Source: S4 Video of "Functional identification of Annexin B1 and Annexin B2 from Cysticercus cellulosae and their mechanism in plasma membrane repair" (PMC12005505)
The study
The authors characterise the two parasite annexins (calcium-dependent phospholipid-binding proteins). In one part they injure the plasma membrane of cultured mouse C2C12 muscle cells with a laser, with or without the annexin genes and with or without calcium, and follow the cells live.

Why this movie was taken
It is the bright-field view of an ordinary (untransfected) C2C12 cell in the condition without Ca2+, a control; a separate movie gives the fluorescence view. The assay uses FM1-43 dye, which is not displayed in this grey-scale view. A 405 nm laser irradiates a 1–2 µm circle (stated settings: 100% power, 40 s). The blue arrow marks the injury site. Single panel, 60× objective. Three images were taken before injury, then one every 10 s for about 6 min. The printed clock (min:s, injury at 0) runs from -00:30 to 05:50. Scale bar 5 µm.

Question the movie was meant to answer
What, if anything, changes in the appearance of the cell, at the injury site and elsewhere, after laser injury in the absence of calcium?

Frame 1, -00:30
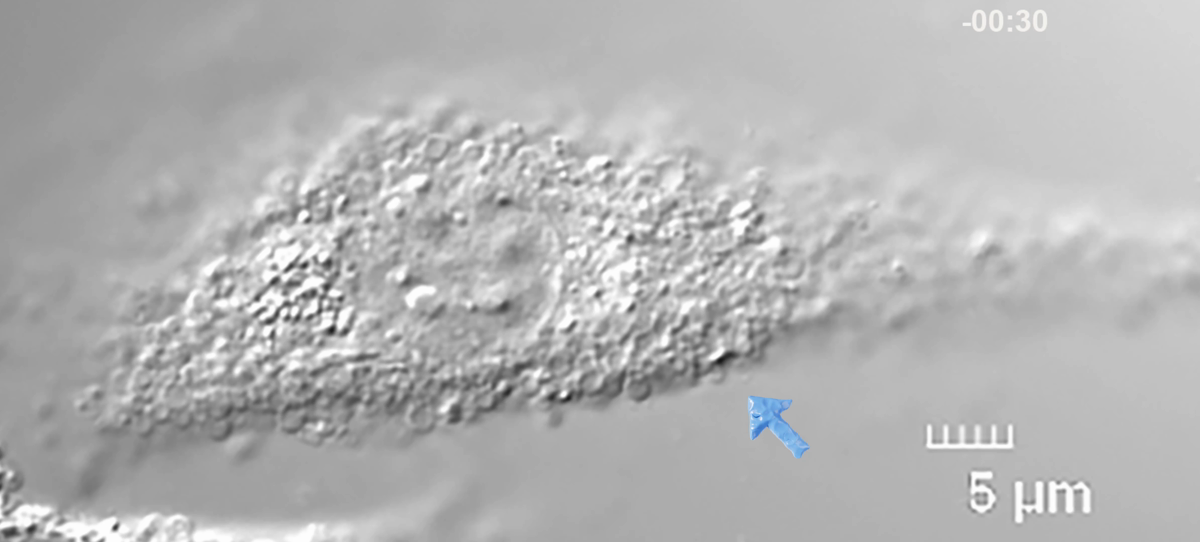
The cell is a C2C12 myoblast, a muscle precursor whose plasma membrane separates calcium-poor cytosol from the medium. In other cells, and in muscle especially, a tear normally lets Ca2+ rush in. That influx triggers repair: annexins bind exposed phosphatidylserine and gather at the wound edge, vesicles fuse, and damaged membrane is shed or capped. With no Ca2+ outside, this trigger should be largely missing, so the experiment asks what an unrepaired wound does to an untransfected cell that carries only its own mouse annexins. FM1-43 entry is not visible here; refractive relief can show only structural consequences such as swelling, blebbing, altered granularity or a changed nucleus.

Before the laser, the myoblast is still attached and elongated, drawn out into a long process on the side near the target. Its oval nucleus has a discernible envelope and prominent internal bodies, probably nucleoli. Densely packed granules and vesicles, probably including mitochondria, lysosomes and lipid droplets, crowd the cytoplasm around it. Rounded, bleb- or vacuole-like profiles, roughly 1 to 1.6 µm across, already line the margin, possibly reflecting stress from calcium-free medium, so they cannot later be credited to injury. The margin by the arrow shows no obvious break.

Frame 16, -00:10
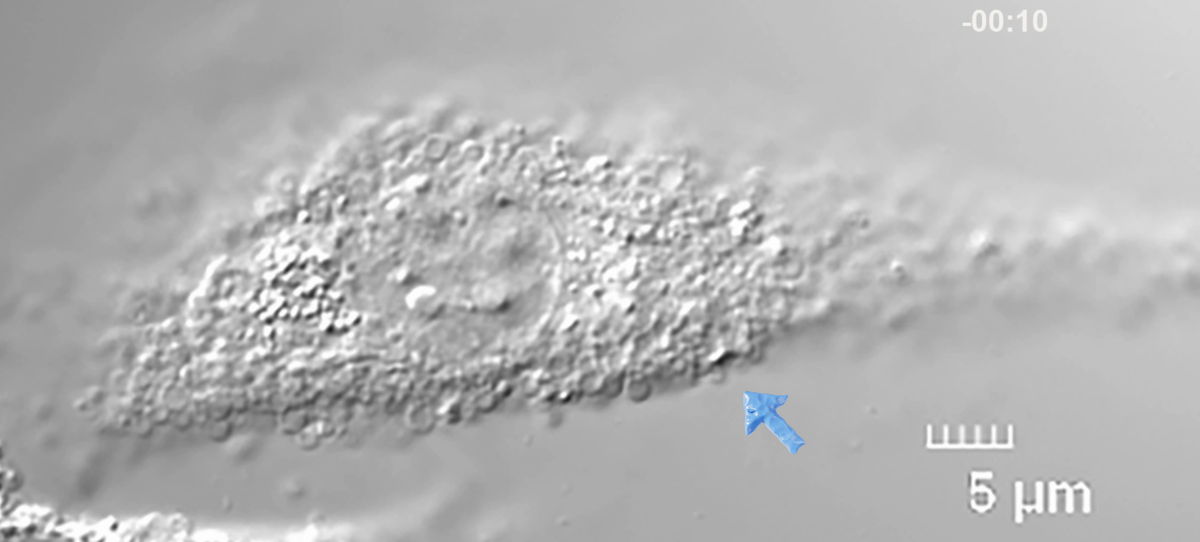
The uninjured myoblast is holding its overall shape while its cytoplasm keeps moving. Between the 10 s images, the tightly packed, refractile granules on the side of the nucleus away from the target shift against one another by well under a micrometre. Thermal jostling plus some motor-driven transport probably accounts for this, and bright-field cannot separate the two. The granules may be lipid droplets or lysosomes, but nothing here identifies them.

The margin beside that cluster becomes slightly more bulged and sharply outlined by -00:20 and stays so. This could be a small local protrusion or bleb, or a slight change in focus; either way, it precedes the laser and lies far from the target.

The nucleus keeps its size and internal bodies, the long process stays extended, and the margin at the arrow is unchanged. Granule movement and minor edge remodelling are therefore this cell's baseline, and an injury effect must exceed them.

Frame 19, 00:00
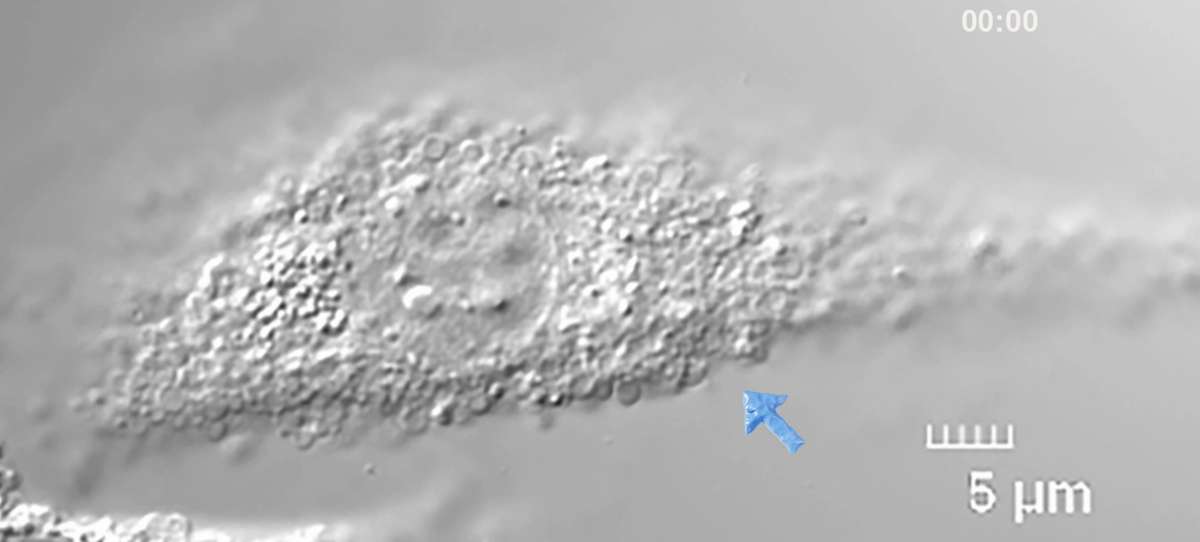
The laser has torn the myoblast's edge and displaced the cytoplasm behind it. Beside the arrow, the compact refractile body that marked the margin at -00:10 is gone. The edge there is now notched by roughly 1–2 µm, about the size of the irradiated spot, with a rounded bleb-like profile on the nuclear side and a small cluster of vesicle-like bodies on the process side. Intense 405 nm light probably disrupted membrane and underlying cortex by photochemical or local thermal damage, so the notch is more likely direct damage or local retraction than repair. Bright-field cannot show whether the membrane is open.

The disturbance reaches well beyond the notch. Vesicles and granules within about 6 µm of it lose their former arrangement almost completely, and the change weakens with distance toward the nucleus. The nucleus, the opposite tip and most of the margin farther away change little. Ordinary jostling is unlikely to explain this, even if irradiation lengthened the interval to the stated 40 s, because it was far weaker before the pulse and is graded around the wound here. Local recoil of the cortex, outflow of cytoplasm or heating are all possible; with no Ca2+ outside, a contraction driven by Ca2+ influx is less likely, though release from internal stores is not excluded. The nucleus keeps its size and internal bodies, and the cell shows no general swelling or collapse.

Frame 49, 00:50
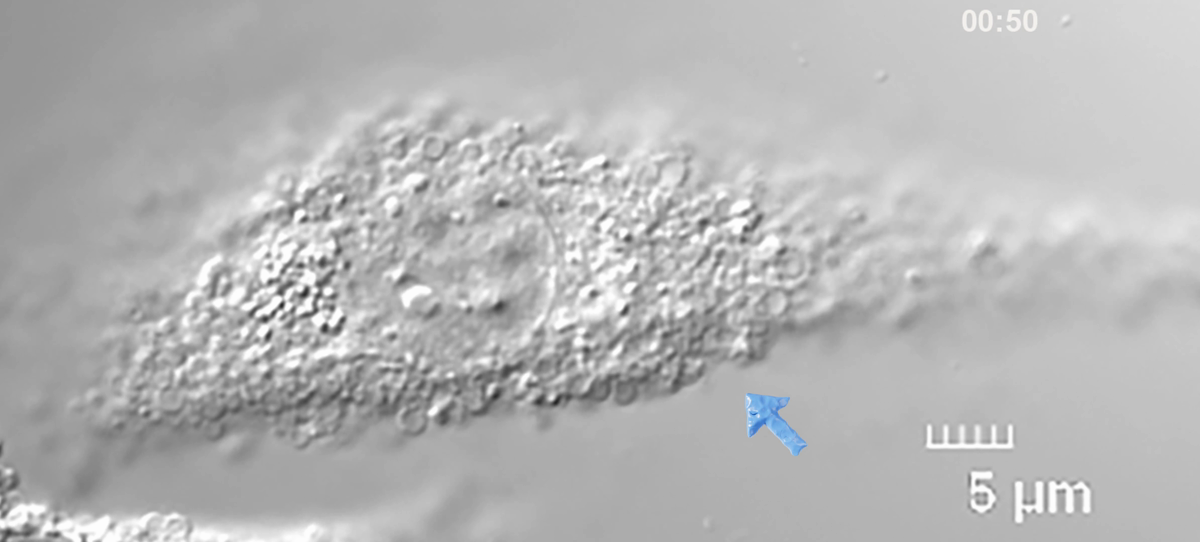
The wounded myoblast is neither visibly rebuilding its edge nor collapsing. The notch beside the arrow persists through 00:50, with the bleb-like profile and vesicle cluster still flanking it. No new bleb, cap or shed vesicle builds up there, and organelles do not stream toward it. That fits a missing Ca2+ trigger for vesicle fusion and annexin recruitment, but a lasting notch does not prove an open membrane: a hole could have resealed without restoring the outline.

A subtler change appears deeper in the cell. The nuclear envelope facing the wounded side gradually sharpens into a smooth arc from about 00:20, and several round vesicles near the upper margin and the base of the process become more clearly ringed. Early water and ion entry through a leak could be smoothing the nucleus and swelling organelles, but slight focus drift could do the same, and nuclear size is not clearly altered. The granules nearby largely keep their arrangement, and the process stays extended, so any wider effect is still mild.

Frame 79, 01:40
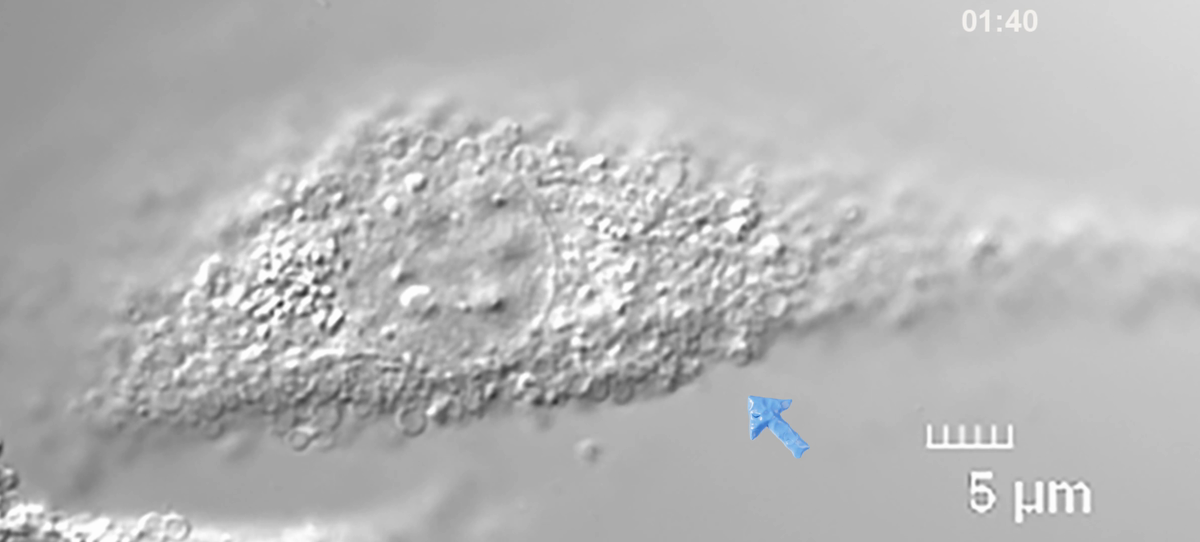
The wounded myoblast does not fill its notch, but the membrane beside it is beginning to change. At the process-side rim, the loose vesicle cluster left by the laser starts to round into a single ringed, bleb-like body, recognisable by 01:40 and absent at 00:50. It could be unsupported membrane bulging where the cortex was lost, or vesicles rounding or merging as they take up water. It sits beside the notch without covering it, so it is not a visible repair cap.

The organelles are otherwise quiet. Many granules between nucleus and wound can be matched across the 50 s, with only small shifts, in contrast to the displacement seen at injury. Reduced transport, from ATP loss or a stiffened cytoplasm, is a possibility, but dense crowding alone could hold them in place. The nucleus keeps the spacing of its internal bodies, and the envelope arc does not move outward, which gives no support to nuclear swelling through a leak.

By 01:40 a rounded body about 1 µm across lies free in the medium, roughly 10 µm from the target. A blurred bleb at the nearby margin, briefly crisp at 01:00, might have released it, but drifting debris is equally plausible, so it is not evidence of wound shedding.

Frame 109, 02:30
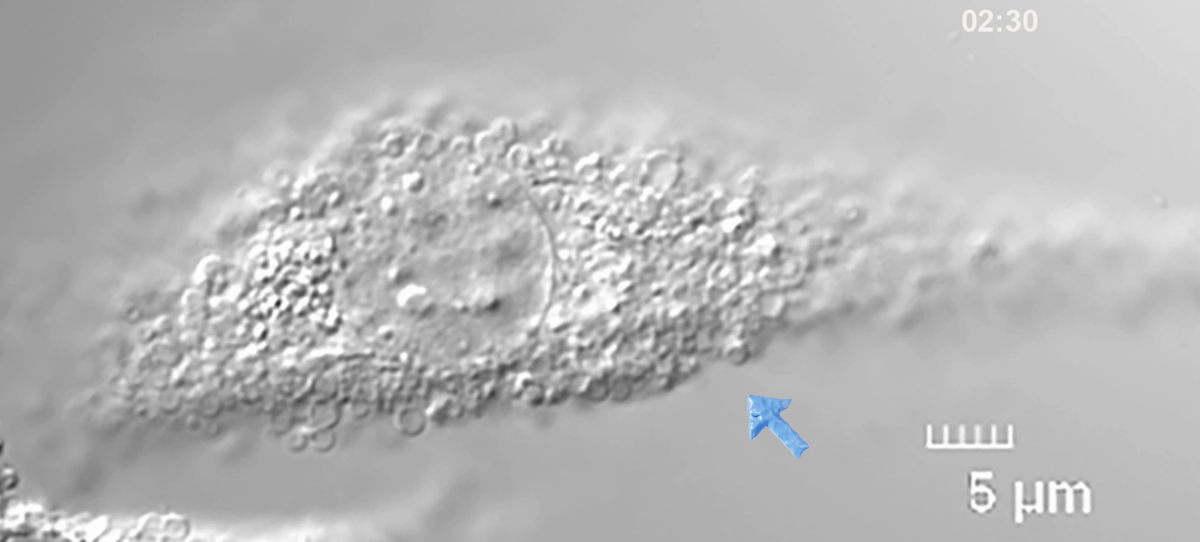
The wounded myoblast still leaves its notch unfilled at 02:30, while round membrane bodies develop around it. The body on the process-side rim is now a distinct ring about 1.2 µm across. A second round body at the base of the process, about 3 to 4 µm from the notch, looks slightly larger and clearer, near 1.3 µm compared with about 1.1 µm just after injury. Slow water entry into vesicles or blebs would do this, although focus could add to the apparent change. Neither body covers the wound, and no vesicles stream toward it.

The cytoplasm at the wounded end also begins to draw in. By 02:30 it has moved about 0.2 µm closer to the nuclear envelope, beyond the small drift shared by the whole field. Loss of cortical support or slow recoil could cause this; swelling of that end would tend to push it outward.

Within the cell, the envelope facing the wound resolves into a finer, more continuous line that can be followed farther toward the upper margin, without moving outward. Internal bodies keep nearly the same spacing, so the nucleus is being seen more clearly, probably through focus or less material above it, rather than measurably enlarging.

The free body seen at 01:40 has left its position by 01:50, and other small particles come and go in the medium. This favours drifting debris over material shed from the wound.

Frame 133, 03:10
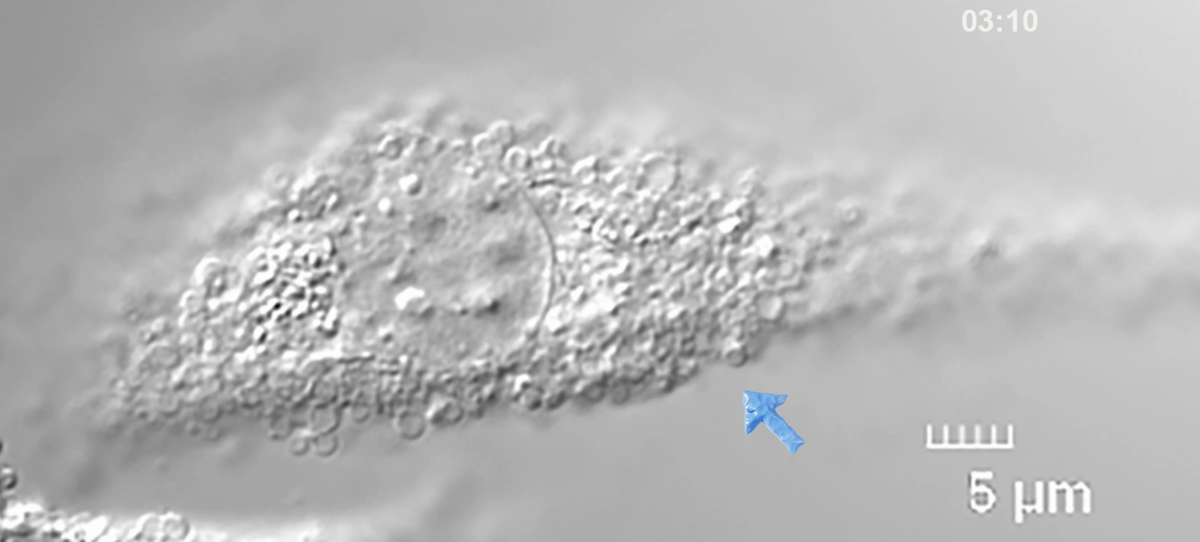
The wounded myoblast neither rebuilds its edge nor breaks down. The notch beside the arrow and the ringed bleb on its process-side rim keep their form through 03:10, and no cap appears. More than three minutes without a structural response is consistent with a missing Ca2+ trigger, but it does not show whether the membrane has sealed.

Change continues in scattered membrane bodies instead. A large ringed vacuole on the upper margin, on the wounded side of the nucleus, looks larger than it did at 01:40, whereas a bleb of similar size on the margin below the nucleus stays the same. At the end opposite the process, one bulge beyond the granule cluster turns into a smooth, rounded body. Selective enlargement suggests osmotic swelling of some compartments, possibly those the leak reaches first, but a change of focus across a rounding cell could sharpen some bodies and not others.

The granule cluster keeps jostling within its outline, with no consistent change in granule shape. The nuclear arc does not advance, so there is still no sign of whole-cell or nuclear swelling.

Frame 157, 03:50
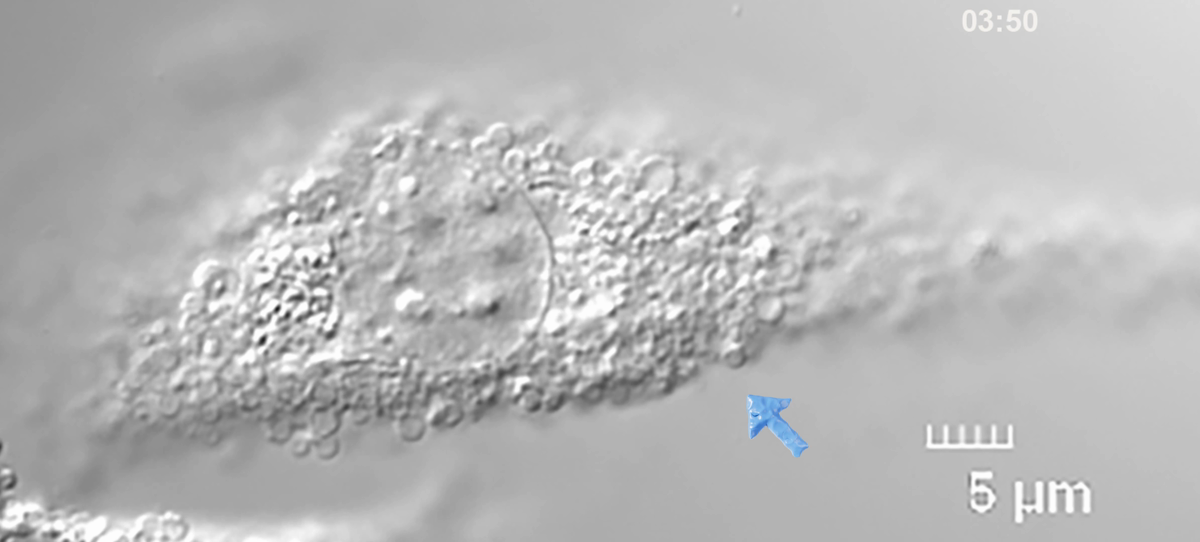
The wounded edge stays unrepaired through 03:50, while the cell around it keeps changing slowly. The notch is neither filled nor widened, and the ringed bleb stays attached at its rim. The round body at the process base is now about 1.4 µm across, and the rounded body at the opposite end stands out as a smooth sphere. The lack of gross breakdown may itself partly reflect the missing calcium. In other injured cells, Ca2+ influx drives repair but also damage, through calpain proteolysis, actomyosin contraction and mitochondrial overload. A wound without that influx could therefore stay open for minutes with little structural change, although a small hole that had closed passively would look the same here.

The nucleus is more fully exposed: the envelope can be followed up to the margin above it, and the vesicles that covered its upper part are mostly gone from view. Its internal bodies lie no farther apart than before, so this fits thinning or displacement of the overlying cytoplasm, or a shift in focus, better than swelling.

Granules beyond the nucleus still shift by well under a micrometre within an unchanged outline, much as they did before injury. The cytoplasm there has not visibly set solid, which weakens the idea of general stiffening. Thermal motion alone could cause this jostling, so it does not show that ATP-driven transport survives.

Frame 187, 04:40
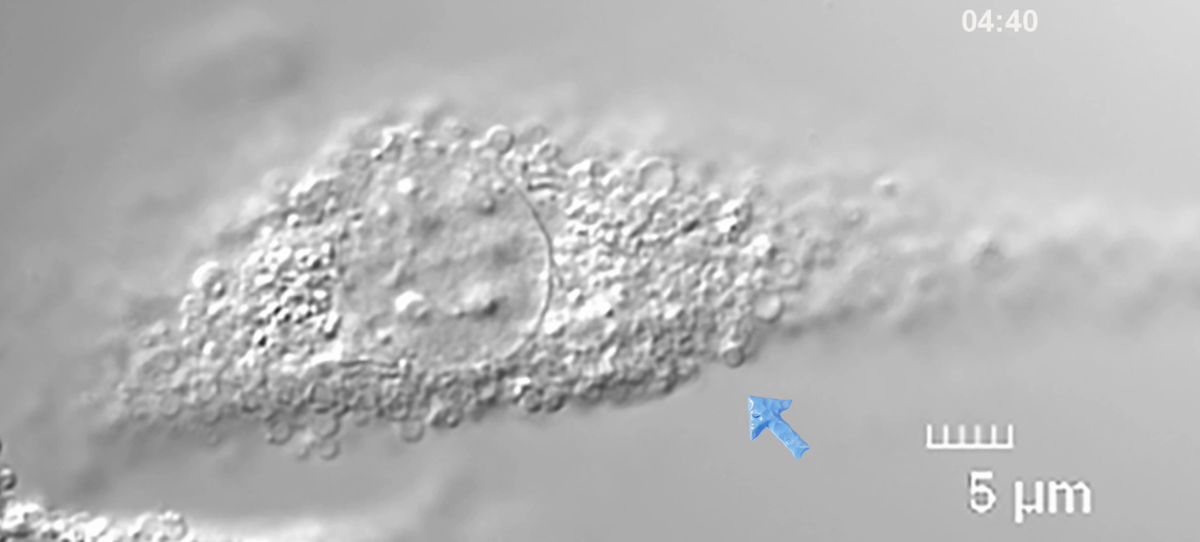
Nearly five minutes after injury the myoblast has neither rebuilt the wounded edge nor broken down. The notch by the arrow and the ringed bleb on its rim persist through 04:40, still with no cap. The wounded end continues to draw in slowly and now lies about 0.3 µm nearer the nuclear envelope than just after injury, a small retraction compatible with weakened cortical support.

The nucleus now shows an almost continuous smooth outline, with its lower border visible as well as the side facing the wound. That makes it look larger and rounder. The side facing the wound has not moved outward, and the internal bodies have not spread, as they should if the nucleus were expanding evenly. Loss of granular material above it, or focus, explains the new outline more simply, although a change in height cannot be judged.

The granule cluster beyond the nucleus keeps rearranging in small steps, while the nucleolus-like bodies beside it stay put, so the granules are moving relative to the rest of the cell. They probably lie in a looser, more fluid pocket of cytoplasm and are jostled thermally, although weak motor activity is not excluded.

A small body appears above the long process only at 04:40, far from the notch, and is probably drifting debris.

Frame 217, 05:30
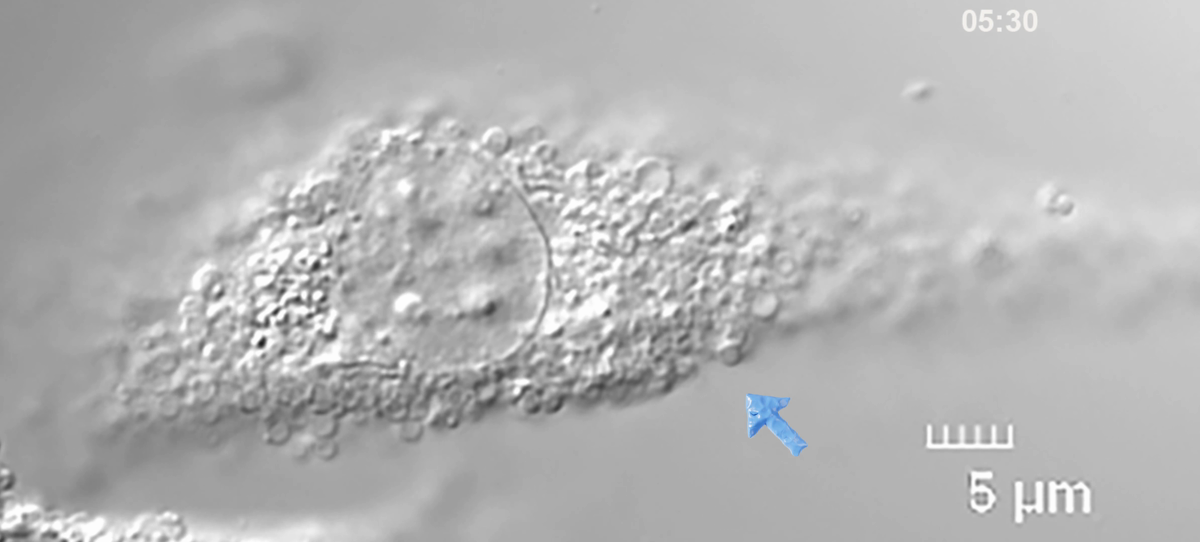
The myoblast's wound remains unrepaired through 05:30: the notch by the arrow is neither filled nor widened and the ringed bleb stays on its rim. The wounded end has crept about 0.4 µm toward the nucleus since injury. The nuclear outline now extends farther around the upper side, without its internal bodies spreading, and a few granules between nucleus and wound shift slightly, within baseline jostling.

The lack of whole-cell swelling does not show that the membrane sealed. Swelling through a leak requires a hole that passes ions but traps cytosolic proteins. A larger wound would lose proteins too, removing much of that osmotic drive, so an open wound could look this quiet while closed compartments inside still took up water. FM1-43 entry is the more direct test.

Outside the cell, a small refractile body appears above the long process at 05:00 and lies about 3 µm away at 05:10; the image labelled 05:20 repeats the one before, so it gives no information on movement. By 05:30 a small cluster and a separate particle lie elsewhere. Such irregular arrivals, well away from an unchanged notch, suggest drifting debris or vesicles from elsewhere rather than wound shedding.

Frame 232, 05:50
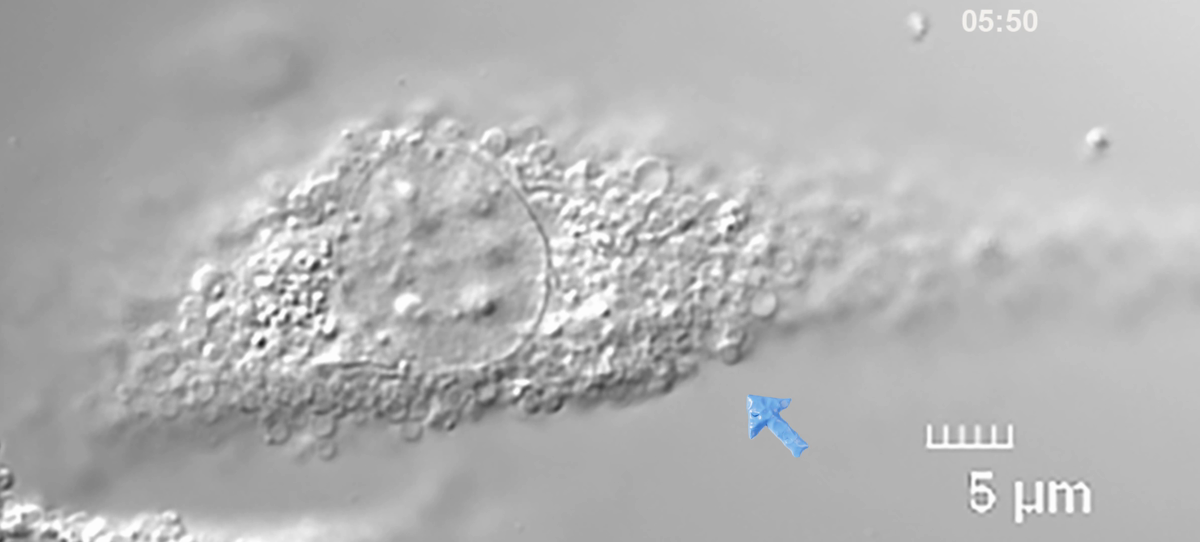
The myoblast ends the recording with its wound structurally unrepaired. Through 05:50 the notch by the arrow is neither filled nor widened, the ringed bleb that formed on its process-side rim stays attached, and the long process stays extended. In C2C12 cells wounded with a laser in other work, vesicles fused under the injury and pushed the membrane out into a convex patch, while cells with impaired resealing kept a concave edge (PMC6594621). The lasting notch here resembles the second outcome.

The nucleus ends with a rounder, more complete outline than it had after injury, yet its internal bodies are about 5% closer together. That argues against even, sideways swelling; exposure of the envelope by a change in the cytoplasm above it, or in focus, fits better. Granules beyond the nucleus shift only slightly.

The free bodies keep moving independently of the wound. The paired body over the process is gone by 05:40, and at 05:50 a single particle lies about 4 µm from that spot. Steps of a few micrometres in 10 s are what Brownian motion gives an unattached, roughly 1 µm particle, so no active release is needed to explain them.

Over the whole movie, the changes most clearly attributable to the laser are the notch and the displaced cytoplasm behind it, both present in the first post-injury image. The later rim bleb and the slow drawing-in of the wounded end probably follow from the wound, but one bright-field cell cannot show whether its membrane stayed open.

